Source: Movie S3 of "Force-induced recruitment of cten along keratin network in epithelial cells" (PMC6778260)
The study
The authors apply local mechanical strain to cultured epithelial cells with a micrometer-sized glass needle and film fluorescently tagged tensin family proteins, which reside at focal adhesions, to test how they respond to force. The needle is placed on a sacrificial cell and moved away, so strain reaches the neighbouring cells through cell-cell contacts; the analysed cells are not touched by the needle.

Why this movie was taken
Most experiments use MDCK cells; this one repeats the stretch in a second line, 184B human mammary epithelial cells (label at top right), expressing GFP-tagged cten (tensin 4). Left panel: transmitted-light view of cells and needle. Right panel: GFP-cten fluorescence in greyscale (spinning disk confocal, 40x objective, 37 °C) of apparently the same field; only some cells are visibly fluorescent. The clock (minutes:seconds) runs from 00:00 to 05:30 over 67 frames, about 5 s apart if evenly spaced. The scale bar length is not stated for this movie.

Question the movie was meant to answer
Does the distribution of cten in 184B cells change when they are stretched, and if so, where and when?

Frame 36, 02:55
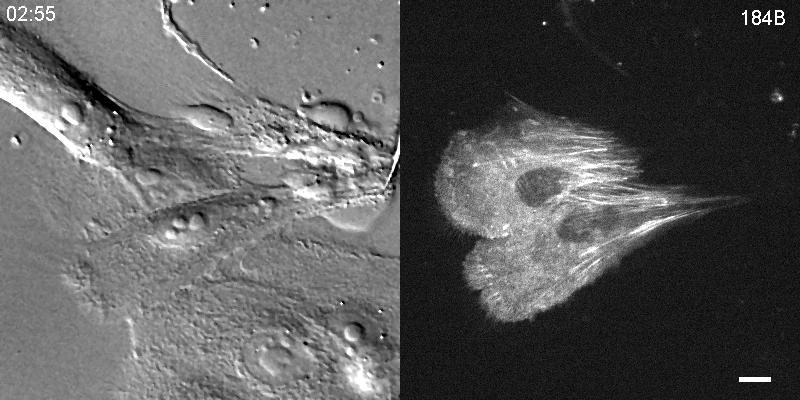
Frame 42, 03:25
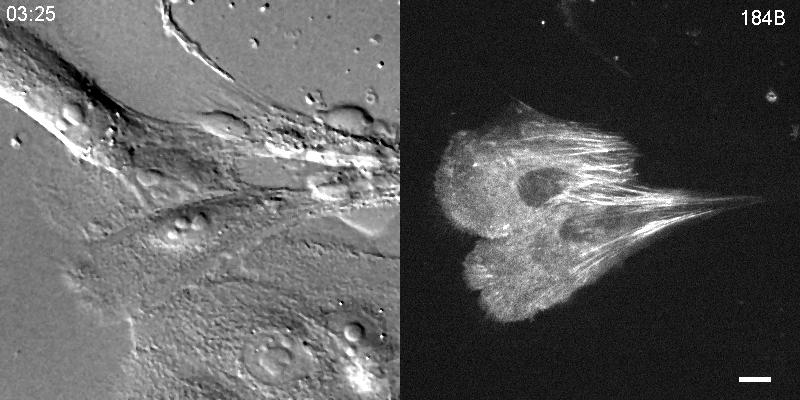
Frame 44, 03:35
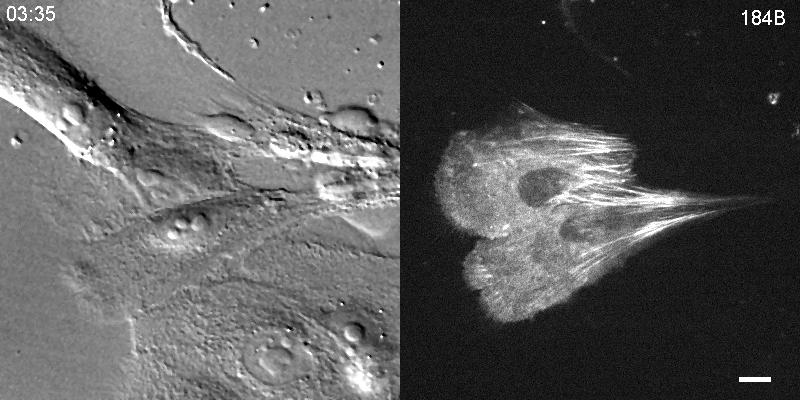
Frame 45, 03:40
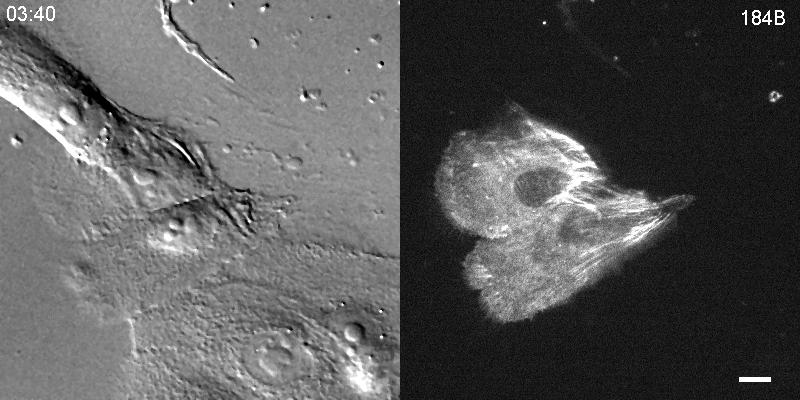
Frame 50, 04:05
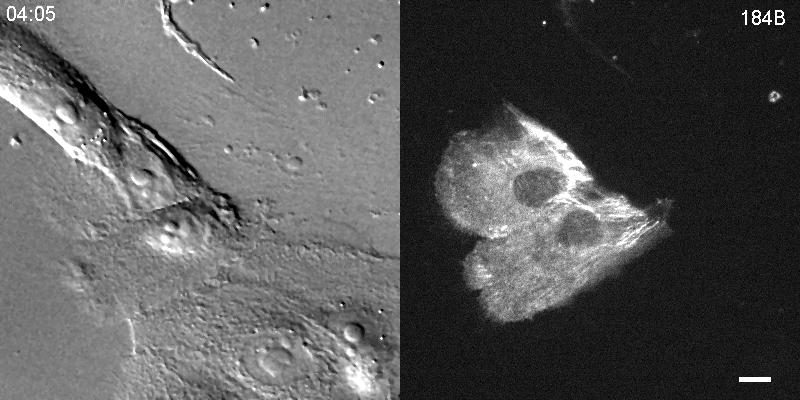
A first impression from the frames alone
Cten stays on the upper cell's bundles after the edge stops following the pull, and on its border band nearly two minutes after release, while the lower cell's lines fade. Frames: the tip stops following from about 02:30, yet streaks stay crisp up to the blunt edge and multiply toward the still-attached shoulder until 03:35. After release at 03:40 they collapse into a bright band that is still strong at 05:30, whereas most of the lower cell's long lines are gone by about 04:05. Both cells lost the same external pull at the same time, so external strain alone does not predict retention. Inference: cten may read tension made by myosin in a purse-string-like free edge, or densely compacted bundles may slow its unbinding by rebinding. The raised ridge in transmitted light makes thick cytoplasm a serious alternative.

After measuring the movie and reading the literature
Cten stays bright at a recoiled cell edge
In one pair of stretched and released epithelial cells, the protein cten stayed concentrated in the piled-up edge of one cell for nearly two minutes while thin lines in its neighbour lost about half their brightness, but the movie cannot tell slow release of cten from a simply thicker edge.

Stated first: the cause cannot be decided. Movie S3 has no volume, keratin or myosin marker, and the nearest substitute, the K18/cten ratio in Movie S9, failed because the recoiled clump is clipped in both channels. Everything below rests on one release event in one pair of cells.

What is seen. During the hold, the blunt part of the upper cell's edge stops advancing between about 01:30 and 02:40, and slips back while the strand below is still drawn out. A hole opens beside it; the upper shoulder stays attached. Streaks at the detached edge keep their cten but gain little. Those leading to the attached shoulder brighten strongly, from 74 to 109% of body proximally and 21 to 67% distally. Gain thus follows the attachment that remains. The detached edge is not slack, since it recoils further at release.

At 03:40 the upper bundles fold into an edge band. Corrected for clipping, its density rises from 1.55 to 1.96 times the body in 15 s and is 1.96 at 05:30, with a decay of 0.016/min (-0.075 to 0.087). The lower cell's tip lines fall at 0.33-0.36/min. They are halved by 05:30, not gone by 04:05. The paper's own fit predicts about 0.34/min for this stretch, so the lower lines are ordinary.

What speaks against a simple story. The lower cell's perinuclear rim does not decay either, so this is not upper cell against lower cell; thick regions in general stay bright. The band's fibre texture smooths out. Its width is constant while it moves inward 13.6 pixels, so I withdraw continued packing across the band as the reason for its flat density. A strand of uncertain owner fades. In S10, one border bundle outlasts interior fibres but does lose cten, at 0.17-0.24/min, so it does not repeat the flat band.

Reading. Bundles with slowly leaving cten heaped into a thick ridge is the best account, about even odds; thick cytoplasm alone is close behind, and resting edge tension is possible. Bundle age is a poor account, because the part fed by younger streaks holds equally.

Slow, history-dependent loss, and retention on tension-free keratin, are the source paper's results. What remains new is small: one event in which two released structures differ. Cten per keratin and per volume after release, unclipped, with and without myosin inhibition, would decide it.

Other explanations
(a) Thick cytoplasm alone, about 0.28. For: the rim was already 1.27x body before stretch; the ridge is raised; the never-fibrous-looking perinuclear zone behaves alike. Against: resolved bundles in the band at f45-48; row total in the outer 40 px about 40% above f1 (41.8 to 58.5), although thickening could do this. Untestable without a volume marker.
(b) Myosin tension in a purse-string-like edge keeps cten on, about 0.15. For: the edge straightens; peripheral actin bundles colocalise with cten in Fig. 1F; band moves inward at constant width, as a contracting or pulled-in edge would; in S10 the border bundle outlasts interior fibres. Against: that S10 border bundle still loses cten; nothing in S3 reports myosin. Cytochalasin does not stop recruitment, but that does not test retention.
(c) Bundle age, about 0.07 as main cause. For: free-edge streaks are bright by f20-25, lower tip lines from f34-36. Against: the band part fed by younger shoulder streaks holds equally (1.74 at f48, 1.80 at f67), though mixing is possible; predicted age effect is smaller than the difference seen.
(d) Clipping: shaped the first impression, but the censored fit and medians remain flat. The fit assumes near-normal pixel values.

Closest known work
PMC6778260 (source, opened): same movie, protein and assay; reports history-dependent loss and retention on tension-free keratin. Left as new: only that, in 1 event, a recoiled edge band did not lose cten measurably while lines in the neighbour followed the published rate, and that gain in the hold was confined mainly to still-attached streaks.
PMC13558057 (passages opened): keratin bundles persist after unstretching, over hundreds of minutes; no cten or tensin passage found.
PMC8932528 (passages opened): plectin-dependent keratin rim beside cortical actin in MDCK; makes a loaded keratin rim plausible; no cten in the passages.
PMC3192770 (search opening only, not opened): myosin prefers stretched actin; different filament.
Other searches found no other paper on cten loss after release; the search covers titles and abstracts in PubMed Central only.

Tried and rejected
K18/cten ratio in the S9 clump: constant at 0.63-0.72, but both channels are clipped, so it tests nothing. Post-release narrowing of the band as sign of packing: came out negative. Fixed polygons for the band: false decay. Peak brightness: clipped. Thresholded excess for lower lines: threshold-dependent (0.7 to 2.2/min), replaced by censored amplitude. White-tophat contrast in the band falls (16.1 at f48 to 10.4 at f67): fibre texture merges into a smooth band, which is against resolved fibres persisting and fits either packing or diffuse cytoplasm. Strand between cells: owner unclear; it fades, and if it is part of the upper cell it is a counterexample to retention on that cell's bundles. S10 tip stalk: dips and returns at f44-48, so its fitted rate is unusable.

